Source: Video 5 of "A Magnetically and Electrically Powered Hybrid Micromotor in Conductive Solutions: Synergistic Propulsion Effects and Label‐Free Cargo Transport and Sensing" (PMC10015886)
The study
The authors roll and steer a metallo-dielectric Janus particle (JP) with a rotating magnet while applying an AC electric field, and test how it interacts with synthetic and biological cargo by dielectrophoresis in conductive solutions.

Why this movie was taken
To present the JP to human leukaemia K562 cells in different states, in 10% PBS and 90% 300 mM sucrose, at 1 MHz, 20 V. The JP (probably 27 µm) is green fluorescent polystyrene with one hemisphere coated in Cr, Ni and Au, which looks dark. Necrotic cells were made with 3% H2O2 for 3 min. Red is propidium iodide, marking cells with a non-intact membrane; green in cells is presumably CFDA, the viability stain. The first frame labels the JP and a red 'non-intact K562'; the last shows green cells and a 30 µm scale bar. These appear to be separate clips with separate clocks (00:00 in the first frame, 02:39 in the last, probably min:s). Widefield microscope, 20x objective.

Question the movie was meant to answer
How do non-intact and intact K562 cells each behave when the JP comes near them under this field?

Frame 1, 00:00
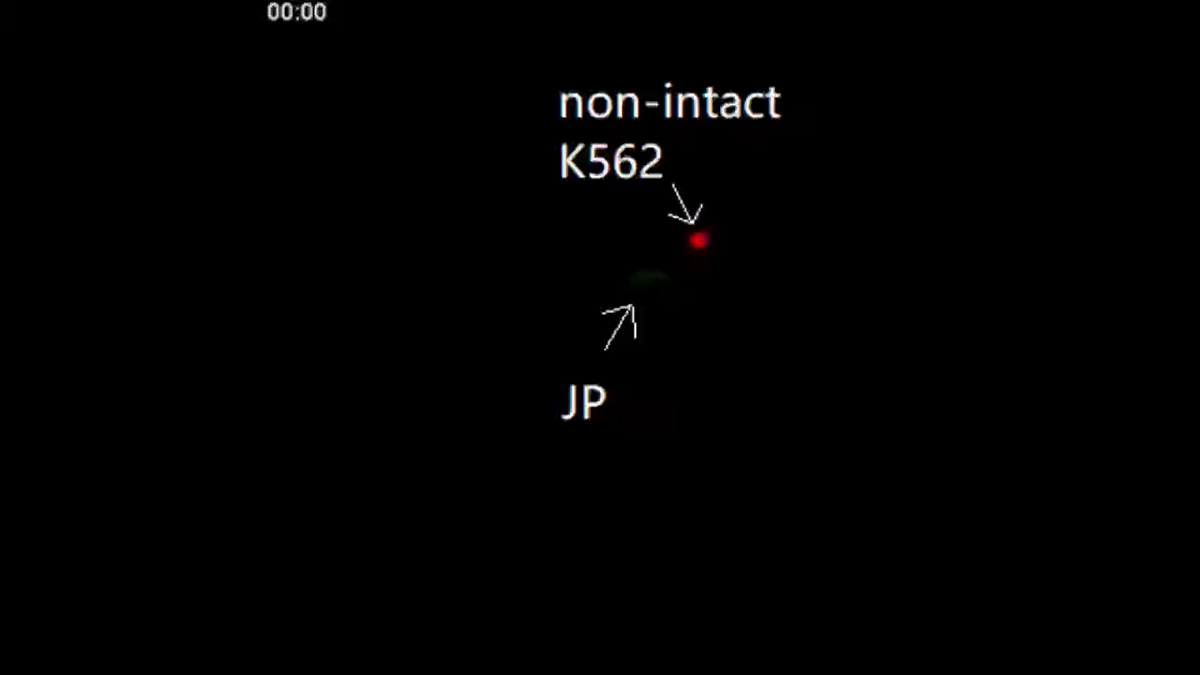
The system pairs human leukaemia K562 cells with a Janus particle (JP) that can be rolled magnetically and distorts the applied AC field, creating strong- and weak-field regions around itself. A living K562 cell's thin lipid membrane insulates an ion-rich cytoplasm. In other mammalian cells near 1 MHz, current crosses that membrane capacitively, so the interior counts; if it polarises more than the dilute, sucrose-rich medium, dielectrophoresis pulls the cell toward strong field (positive DEP). Peroxide injury can permeabilise the membrane, letting ions leak out until the interior roughly matches the medium. Such a cell should respond weakly or be pushed toward weak field (negative DEP). The experiment therefore probes whether the JP can sense membrane integrity through force, without a surface label.

Here one non-intact K562 cell lies close to the JP but apparently not touching it. Propidium iodide has entered through its failed membrane and bound nucleic acid, so the compact bright spot probably marks mainly the nucleus, and the cell's true edge is unseen. The JP shows only a faint crescent of exposed polystyrene, its metal-coated half being dark. No intact cell is visible. A single frame cannot show attraction, repulsion or whether the field is on.

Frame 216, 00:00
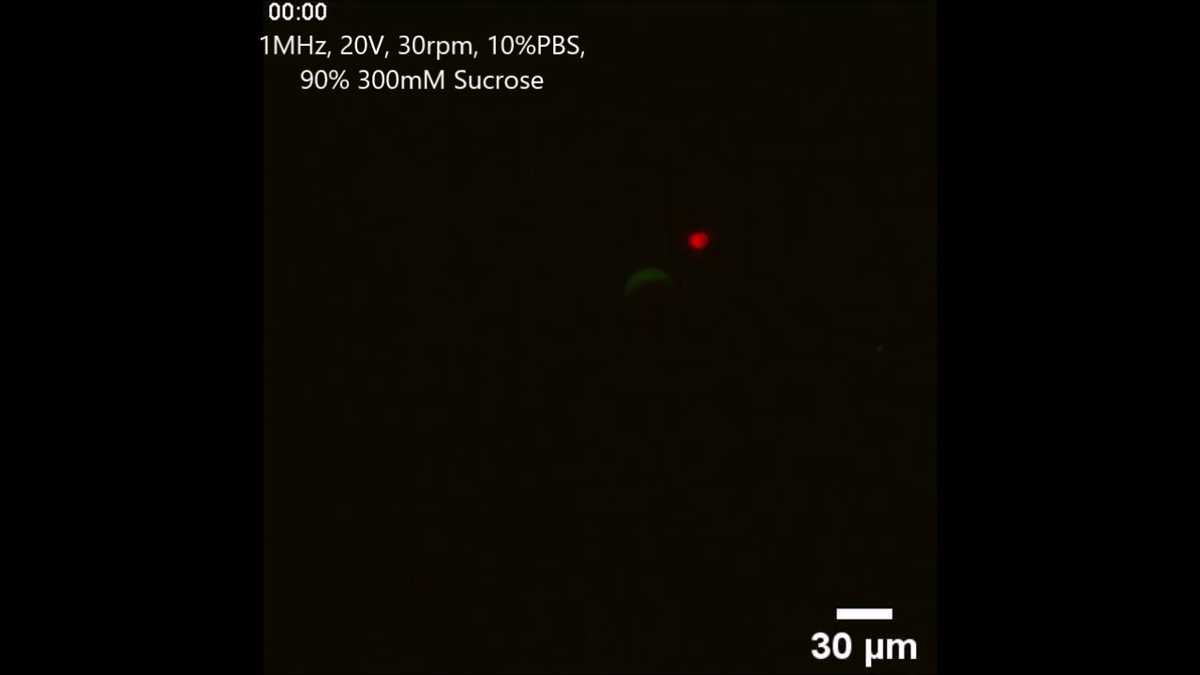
The damaged K562 cell and the JP have not moved relative to each other. The clock still reads 00:00, so this is the same starting state and says nothing yet about attraction or repulsion. The crescent looks clearer only because the display is brighter, not because the JP has turned.

The scale bar now gives sizes. The propidium iodide-stained region is about 10 µm across, smaller than the 15–20 µm usually reported for K562 cells. This supports a mainly nuclear signal, although peroxide may also have shrunk the cell. The crescent is roughly 24 µm wide, consistent with a 27 µm JP. The stained nucleus is probably 20 µm or so from the JP surface, so the cell itself is likely still free.

The stated 30 rpm would let a 27 µm sphere roll at most about 40 µm/s without slipping, enough to close that gap within a second. Any early approach could therefore reflect JP rolling, rather than dielectrophoretic pull on the cell.

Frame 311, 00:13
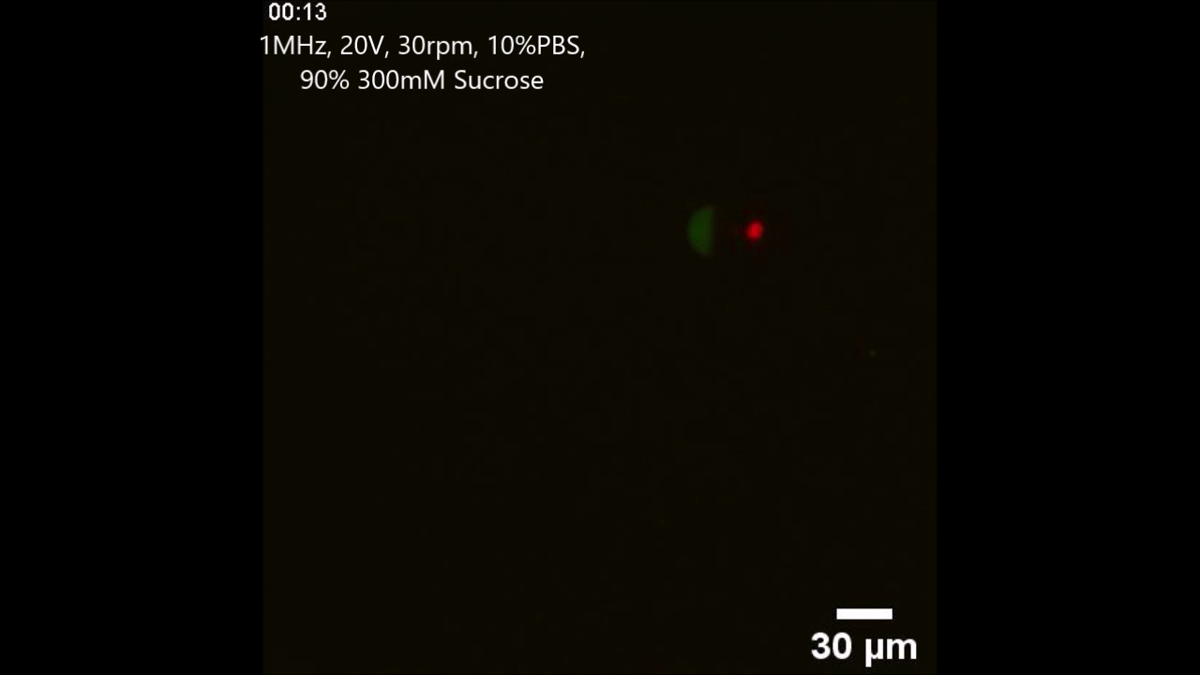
The JP has engaged the non-intact K562 cell and carried it about 30 µm, with the cell leading. The cell barely moves until about 00:05, while the JP rotates from presenting bare polystyrene to presenting its metal half. Cell and JP then travel together until about 00:11 and stop together, so free drift is unlikely.

The stained nucleus stays roughly 9–12 µm from the metal surface, about one K562 cell radius, so the unseen cell body is probably at or near contact. If the field runs vertically, the side of a metal hemisphere is a weak-field pocket, so this position fits negative DEP in an ion-depleted cell. Simple pushing would look much the same from behind; reversing or turning away would test for trapping.

The JP averaged only about 4–5 µm/s, far below the no-slip limit given earlier, suggesting slip or intermittent drive.

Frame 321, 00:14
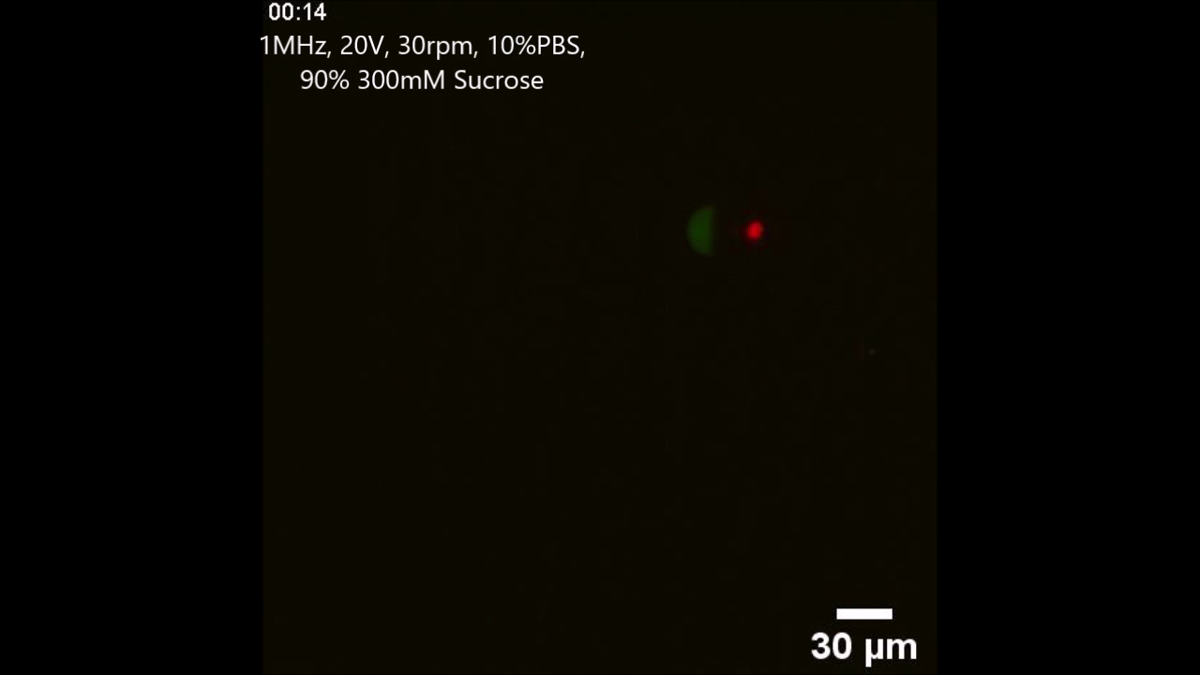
The non-intact K562 cell and the JP remain parked together: over about a second, neither shifts measurably and the propidium iodide-stained nucleus stays about 9 µm from the metal surface. There is no sign of the cell being drawn further in or pushed away, but this is weak evidence for a dielectrophoretic trap. A free cell of K562 size should diffuse only about 0.2–0.3 µm in a second, so a settled or lightly adhering cell would look just as still.

The JP's bare half now forms nearly a half-disc about 27 µm tall, so its metal–polystyrene boundary stands roughly upright. Metallo-dielectric Janus particles elsewhere align that boundary with the AC field, so this fits a vertical field that is on, although the magnet could also hold this pose. At 30 rpm a second is half a turn, so the absence of travel suggests that rolling is paused.

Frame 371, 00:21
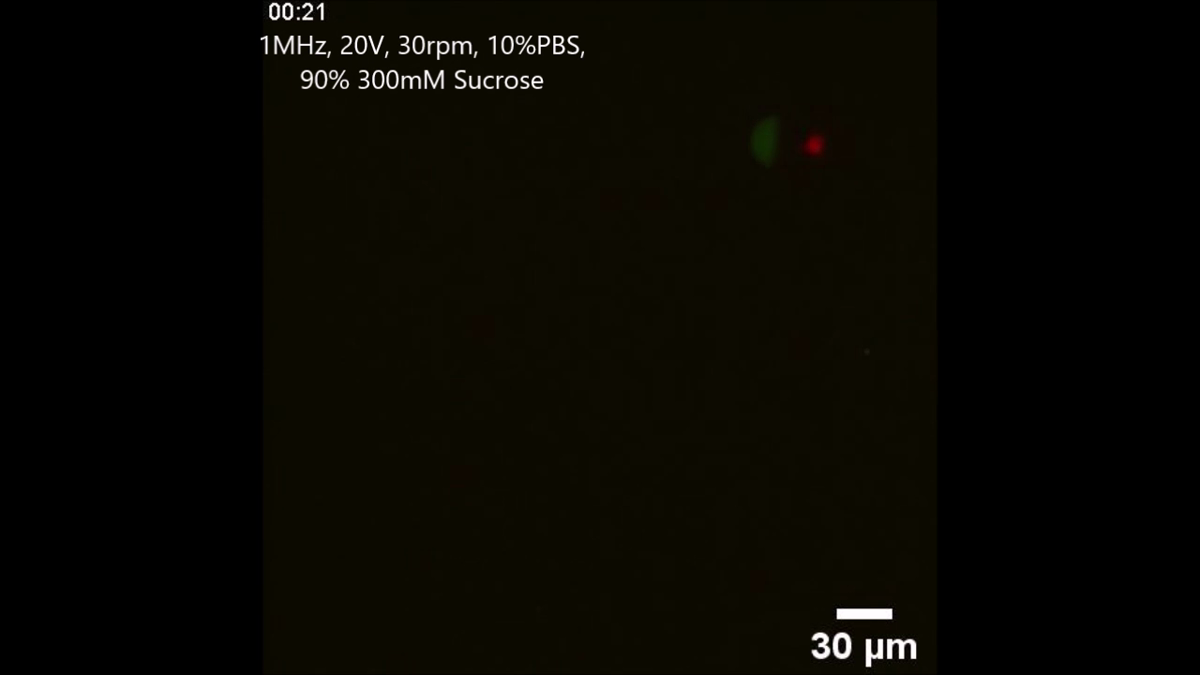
The non-intact K562 cell is now being towed sideways, which makes simple pushing unlikely. The JP backs up about 6 µm, then reverses and travels roughly 60 µm, mostly along its metal–polystyrene boundary, at right angles to the line joining it to the cell. At first the cell hardly follows. By 00:17 the propidium iodide-stained nucleus trails by about 15 µm, still about 10 µm from the metal surface. By 00:18 it swings back beside the metal pole, lags again by about 7 µm at 00:19, and draws level by 00:20.

Repeated lag and recentring argue against rigid attachment. They fit a soft negative-DEP pocket opposed by drag, but the nucleus dims and blurs as the cell rejoins, appearing only 3–6 µm from the metal edge, and partly recovers by 00:21. The cell has probably shifted in height along the curved surface; bleaching or dye loss would not readily reverse. Flow around the rolling JP could lift a cell and carry it forward in this way without a trap, and a sticky tether could contribute, so without a field-off comparison DEP is not proven.

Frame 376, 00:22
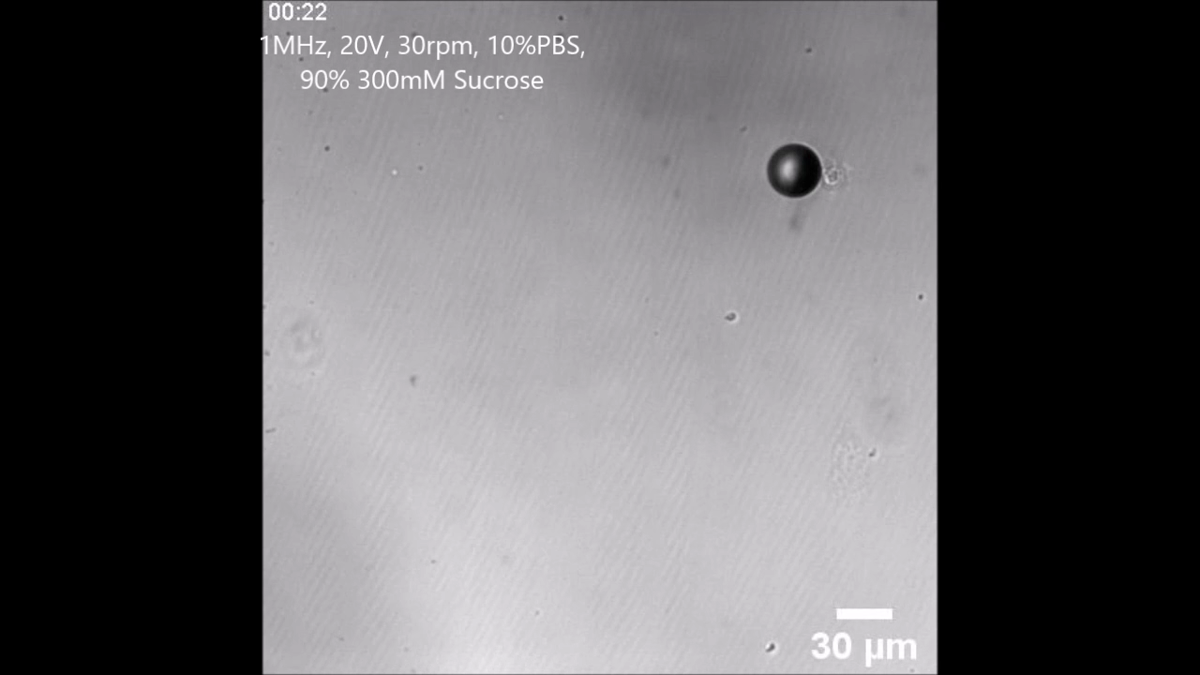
The non-intact K562 cell can now be seen as a whole body held against the JP, not just as a propidium iodide-stained nucleus. In transmitted light it is a pale, granular, roughly 15–17 µm body with a ragged edge, beside the sphere where the metal half faced. Healthy K562 cells usually look smoother and more sharply outlined, so the low contrast fits leaked cytoplasm and a failed membrane. A denser clump, about 9 µm across, lies about 20 µm from the JP centre, matching the stained spot just before the switch, so it is probably the nuclear region. This supports the earlier inference of contact or near-contact at the metal side, though overlap in height could hide a thin gap.

Once in this view, JP and cell stay still, so holding is not tested further. The pair's roughly 18 µm jump coincides with the imaging switch and may be an optical offset, so it is not evidence of transport.

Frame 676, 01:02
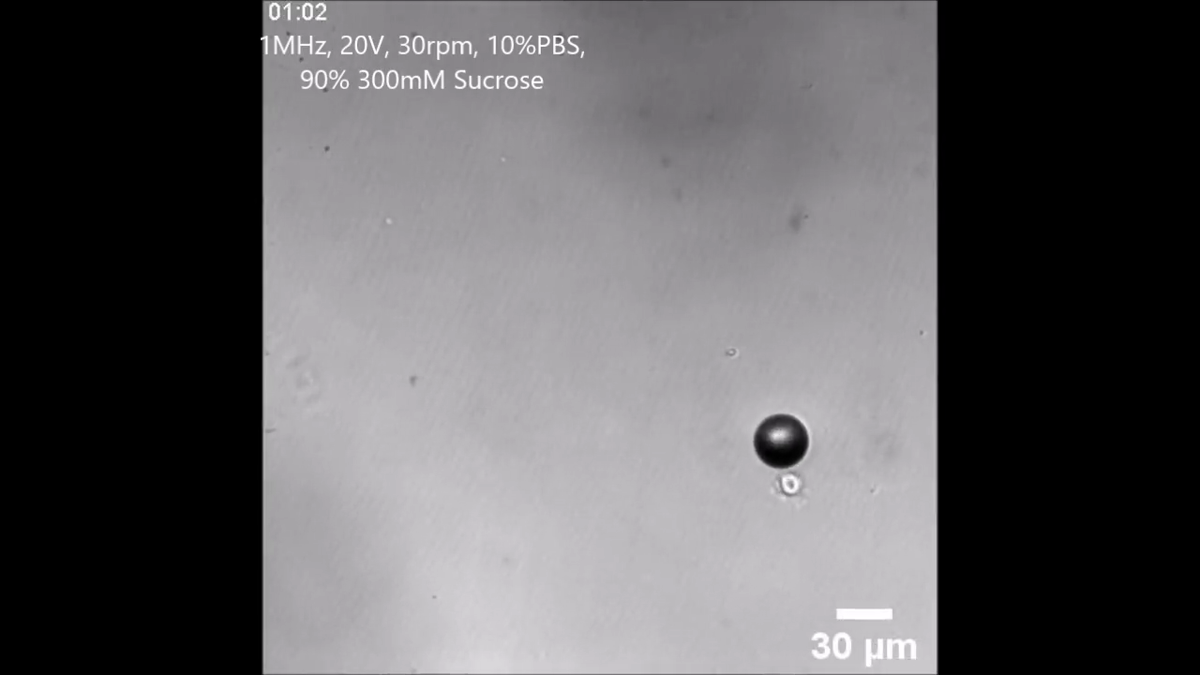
The JP keeps the non-intact K562 cell through a long tow and then a turn, so the holding site appears to belong to one face of the particle. Until about 00:48 the JP rolls roughly 105 µm at 4 µm/s, with the cell carried at its side. By 00:55 the JP has pivoted: the band of light across the sphere has turned about a right angle, and the cell has swung some 80° around it. The JP then heads off along its new boundary direction, again towing the cell sideways. Substrate debris shifts about 20 µm during the turn, probably a stage move, so the JP itself travelled little then.

The probable nuclear clump varies from about 20 to 25 µm from the JP centre without escaping, fitting a compliant negative-DEP pocket beside the metal. Viscous drag at this speed is only about 1 pN, so a weak trap would suffice, but a flexible adhesive tether remains possible without a field-off release.

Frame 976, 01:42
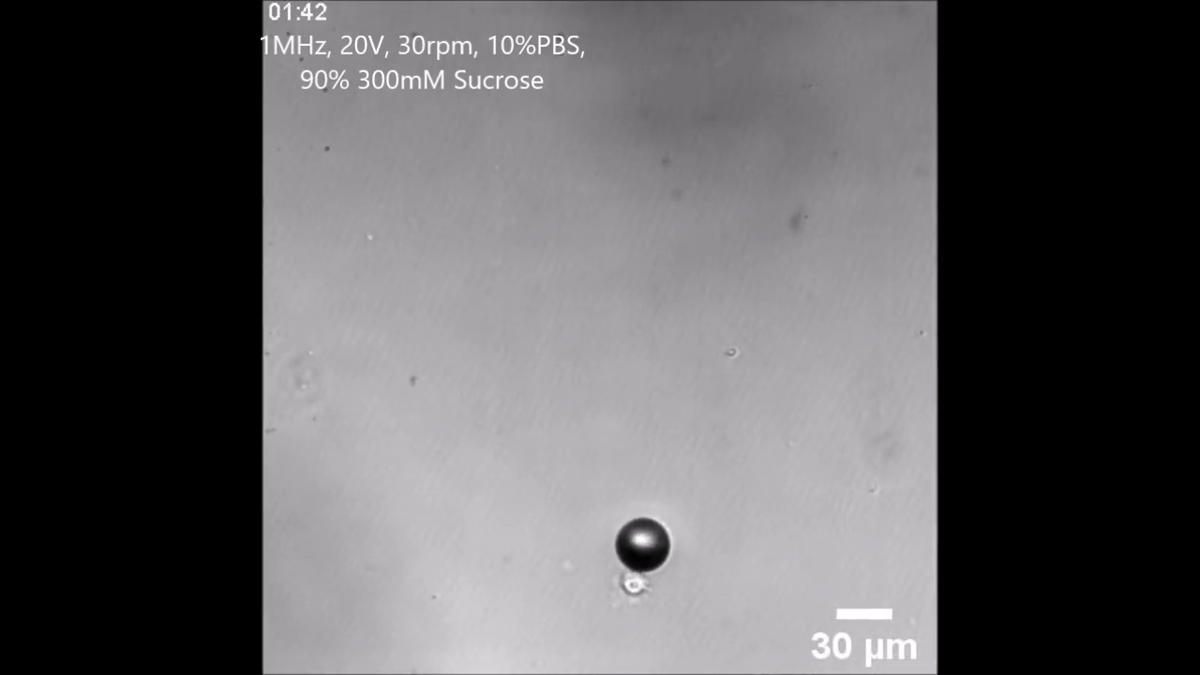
The JP keeps hold of the non-intact K562 cell through a full stop and a reversal of rolling. Until about 01:27 the JP travels roughly 110 µm at about 4 µm/s, then pauses for some 6 s, and backs up about 28 µm by 01:42 while the cell stays on the same side. During the pause the band of light across the sphere also stops rocking, so rotation and its flow have probably ceased, yet the cell stays beside the same face. That is weak evidence alone, because a free cell would diffuse well under 1 µm. In slow viscous flow, forces caused by rolling should reverse with the roll, so flow alone is less likely to hold the cell both ways. This weakens, without excluding, the flow alternative raised at 00:21. A weak-field pocket depends on the metal shape, not travel direction, so negative DEP still fits, as does adhesion near the rolling axis.

The cell swings some 25° around the JP after the reversal, its clump staying about 20–26 µm from the JP centre. The JP's course line also turns by 30–40°, so the cell may be following the turning metal face, or drag may have shifted it within a soft trap. Its granular body shows no obvious break-up, so the damaged cell survives towing as one piece.

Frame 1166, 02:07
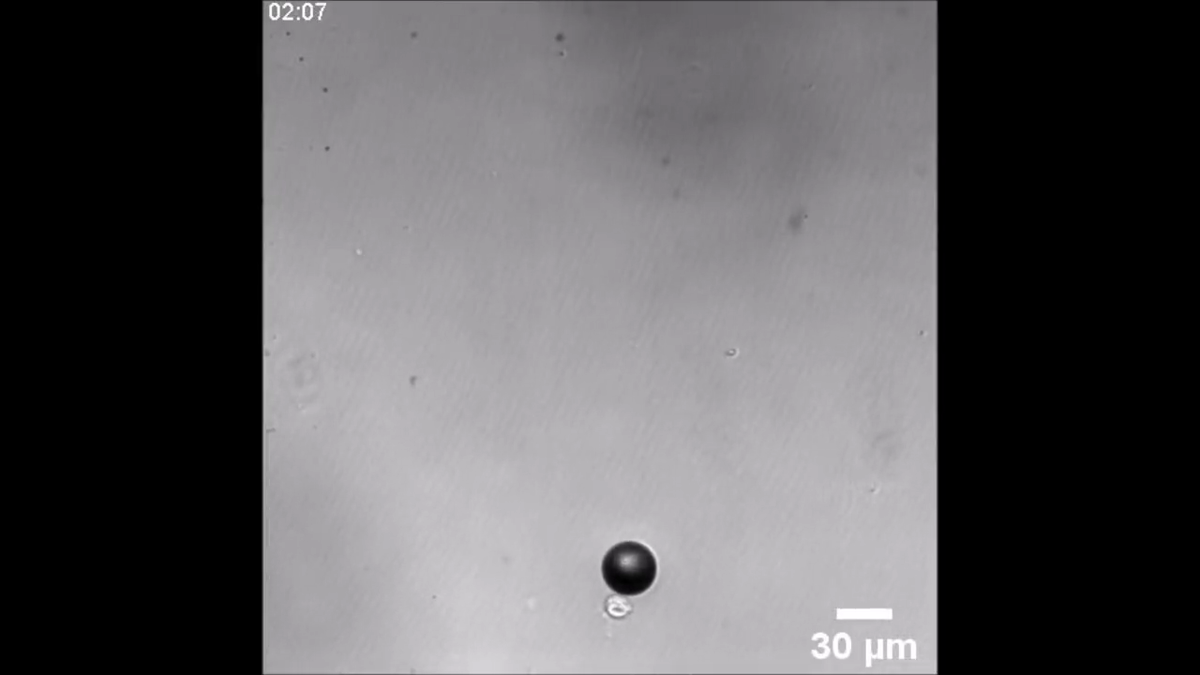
The non-intact K562 cell behaves like a drag-loaded cargo in a compliant holding site, trailing the JP whichever way it rolls. From 01:42 to 01:55 the JP travels about 35 µm one way, with a pause of about 5 s on the way, and the cell swings some 40° around it. It then rolls about 6 µm further before turning, and by 02:07 has come back about 33 µm, the cell swinging a similar angle the other way.

The two course lines differ by about 20°, so a turning metal face could explain roughly half the swing; the rest is probably viscous lag. The cell's recentring by about 10° between 01:55 and 01:59 coincides with the JP rolling on and then back by about 6–7 µm, so reversed drag explains it without a restoring force.

The nuclear clump stays about 22–26 µm from the JP centre, arguing against a rigid bond. Negative DEP fits, but so does an elastic tether. The displayed field settings vanish at about 02:00 while the cell stays held; whether the field was then still on is not stated, so the last reversal is weaker evidence for DEP. The cell stays in one piece.

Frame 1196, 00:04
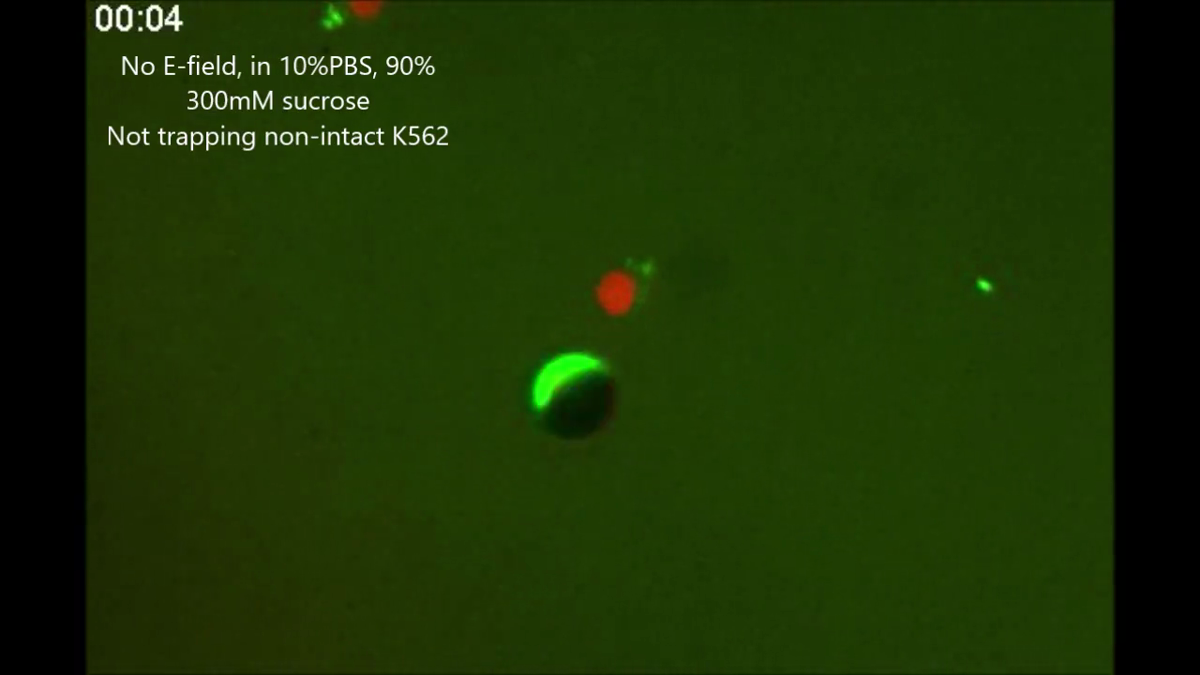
The damaged K562 cell is now meeting the JP without the electric field, in what is the matching control from a separate recording. Here the cell is deflected rather than captured. After a brief pause the rolling JP covers about 60 µm at roughly 20 µm/s, alternately exposing polystyrene and metal as it turns, so no field alignment seems to hold its boundary upright. The propidium iodide-stained nucleus shifts about 15 µm, forward and aside, while a second damaged cell stays put, so this is a local effect. The nucleus remains about 35 µm from the JP centre, against 20–25 µm when held earlier, probably leaving a gap of over 10 µm. Fluid displaced by the JP is therefore the likely pusher.

One approach without contact cannot yet show that capture needs the field, and it shows that rolling flow alone can shift a cell. Adhesion is not tested either, because the JP has not touched the cell or moved away.

Small puncta move with the nucleus, possibly CFDA product left in membrane fragments.

